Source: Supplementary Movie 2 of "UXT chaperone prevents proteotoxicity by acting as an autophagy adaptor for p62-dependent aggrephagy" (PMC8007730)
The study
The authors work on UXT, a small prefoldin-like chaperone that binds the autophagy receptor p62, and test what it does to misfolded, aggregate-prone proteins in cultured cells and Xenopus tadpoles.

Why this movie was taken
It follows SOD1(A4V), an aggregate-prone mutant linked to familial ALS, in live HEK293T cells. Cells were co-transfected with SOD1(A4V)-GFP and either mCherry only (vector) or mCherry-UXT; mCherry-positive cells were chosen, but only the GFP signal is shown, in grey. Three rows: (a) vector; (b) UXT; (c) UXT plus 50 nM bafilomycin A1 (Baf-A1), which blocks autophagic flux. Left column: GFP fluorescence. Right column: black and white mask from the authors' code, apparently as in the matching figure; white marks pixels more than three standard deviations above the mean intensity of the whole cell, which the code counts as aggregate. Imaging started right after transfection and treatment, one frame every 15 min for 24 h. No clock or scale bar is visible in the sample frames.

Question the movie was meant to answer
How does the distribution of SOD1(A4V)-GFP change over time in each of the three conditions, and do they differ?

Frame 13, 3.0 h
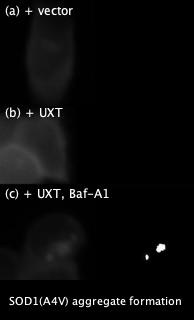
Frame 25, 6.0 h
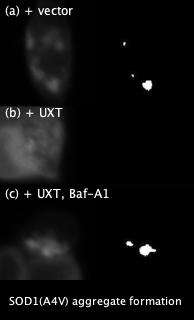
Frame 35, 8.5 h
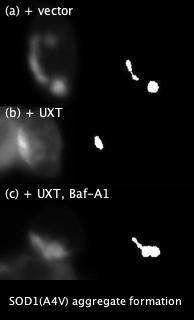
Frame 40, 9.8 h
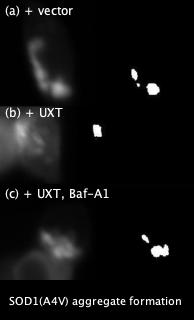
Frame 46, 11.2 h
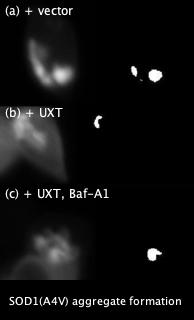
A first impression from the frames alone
The UXT-only cell holds far more diffuse SOD1(A4V) than the other two cells had when they formed foci, as if its apparent solubility limit were higher. Seen: the Baf-A1 cell forms foci by 2.5 h at a very low diffuse signal and the vector cell at about 5 h at a low one. Both then keep dim cytoplasm while the assembly brightens. The UXT-only cell is already clearly brighter at 3-5 h without foci, and ends bright and diffuse. Known: when assembly is limited by a saturation concentration, added protein goes to the assembly and the dilute pool stays nearly fixed. Inference: UXT with working lysosomes may raise the effective threshold by chaperoning, or by removing seeds continuously. Blocking acidification may lower it, for example through accumulated p62 bodies acting as seeds. That predicts a shift in threshold rather than only faster clearance. Expression and display scaling may differ between rows.

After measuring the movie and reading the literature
UXT cell stays brighter before protein clumps form
In this movie the one cell given UXT (1 of 1) carried about two to four times more diffuse mutant SOD1 before clumps appeared than the one control cell and the one drug-treated cell, but with a single cell per condition, unconfirmed brightness scaling and wide differences between neighbours, it does not show that UXT raises the level at which clumping starts.

What cannot be tested comes first: the movie has one vector, one UXT and one UXT+Baf-A1 cell, and no other movie shows this experiment. A threshold claim needs many cells on one scale, Baf-A1 alone, and UXT or p62 mutants. None is available here.

The observation holds for these three cells. At 5 h, with no discrete foci, the UXT cell's diffuse signal is about 51 grey levels; the vector cell had 22-23 and the Baf-A1 cell 11-12 when their foci appeared. Backgrounds are near zero in all rows. In the vector and Baf-A1 cells the diffuse pool then stays at 18-26 and 8-14 while total signal rises several-fold, as if new protein went to the assembly.

Two measurements go against a simple raised limit. The UXT cell does form assemblies, and its diffuse signal is not held: it dips from 59 to 44, reaches 76 with an assembly present and ends near 130, while the cell rounds up. And in the Baf-A1 field 1 of 2 visible neighbours holds 21-39 against 8-13 in the selected cell without a lasting assembly. Its transfection status is unknown and stray light contributes, so this is a warning about cell-to-cell spread, not a refutation.

One measurement goes against my preferred reading. By eye, assembly in the UXT cell begins at 5.25-6.5 h, near the vector cell's time, which would suit a shared lag. A local-peak test applied alike to all three gives 3.0 h for Baf-A1, 5.0 h for vector and 7.75 h for UXT. Bright background and the overlapping neighbour blunt that test in the UXT cell, as they blunt the authors' mask, whose cut-off there is about twice the vector's. The lag is therefore unproved.

Fig. 4d shows these cells and Fig. 4e an onset delay in the UXT group. The paper explains it by autophagic clearance and does not exclude a chaperone role; blots described in the response support less insoluble SOD1(A4V) with UXT. Diffuse signal is not analysed there. The nearest opened work bins huntingtin inclusions by expression and finds that hsp40 suppresses them. The UXT authors later stressed comparable expression and found aggregates less mobile with UXT.

Judgement: observation confirmed in 1 of 1 UXT cell; cause untested. Expression heterogeneity with a lag about 50%, a UXT-dependent threshold shift about 20-25%, scaling or thickness about 15%, clearance alone about 10%.

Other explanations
1. UXT plus autophagy raises an apparent threshold by chaperoning or removing seeds (about 25%). For: 2-4x higher diffuse level before foci, later onset by the same statistic and in Fig. 4e; mean panel brightness similar in vector at 17.75 h (57) and UXT at 6 h (62) with very different assembled fractions. The authors do not exclude a chaperone role. Against: diffuse level about doubles with an assembly present, so one fixed higher limit fails; the neighbour in the Baf-A1 field; in the authors' follow-up UXT makes SOD1(A4V) aggregates less mobile and lowers soluble ubiquitinated protein and mutant p62 under MG132 plus Baf-A1, which is not simple solubilising.
2. Row-specific display scaling or thickness (about 15%). For: no scaling statement seen; rows a and c reach 255, row b about 187-216; a bright neighbour overlaps the UXT cell; late rounding. Against: equal backgrounds, similar starting levels of 8-16 at 0-0.5 h. Scaling cannot explain shapes within a row.
3. Only faster clearance, the paper's model (about 10% as the whole answer). For: Fig. 4b, c, e; blots described in the authors' response, with UXT lowering insoluble SOD1(A4V) at most time points and blocked autophagy attenuating this. Against: it does not by itself explain high diffuse signal before any visible assembly, unless seeds are cleared; total GFP in the UXT view does not fall as the assembly goes (257k at 14.25 h, 297k at 21.25 h, neighbour included).

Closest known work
Nearest: PMC3873573 (opened, passages): huntingtin exon 1 in Neuro2a cells, inclusions scored by expression-level bin and time; hsp40 stabilises monomers and suppresses inclusions. Same idea of a chaperone shifting aggregation at matched expression; differs in protein, chaperone and having many matched cells.
PMC8007730 (source, opened): same cells, onset delay in Fig. 4e; no diffuse-pool analysis seen.
PMC11910115 (opened, passages): same authors, SOD1(A4V)-GFP with UXT variants, live imaging with MG132 and FRAP; notes that transient-transfection levels confound and uses cells with comparable expression. No threshold measurement seen.
PMC6484782 (opened, passages): alpha-synuclein in yeast, concentration- not time-dependent inclusion formation, A53T threshold 56% of wild type, autophagy clears inclusions.
PMC8597841 (opened, passages): SOD1(A4V) turnover in single cells; the misfolded level triggering collapse may be cell-specific.
PMC13012725 (abstract only): nucleation barriers let proteins stay soluble above saturation.
Left as new: only an untested suggestion for UXT and SOD1(A4V), from one cell per condition.

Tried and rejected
Earlier statement that vector and UXT onset times match: downgraded, because the local-peak test gave 5.0 h against 7.75 h; only the eye supports 5.25-6.5 h, and the texture test showed no jump. Earlier statement that the Baf-A1 field has a bright neighbour without assembly: narrowed to 1 of 2, because the left neighbour shows a crescent; the bottom neighbour crosses the peak threshold once at 14.5 h, with no lasting assembly seen at f58 or f86. Mass balance of assembly against diffuse gain: inconclusive, the neighbour overlaps. Mask for onset: rejected, its cut-off follows panel brightness. First segmentation run failed on blank f2. Low vector box unused, the cell moved out.

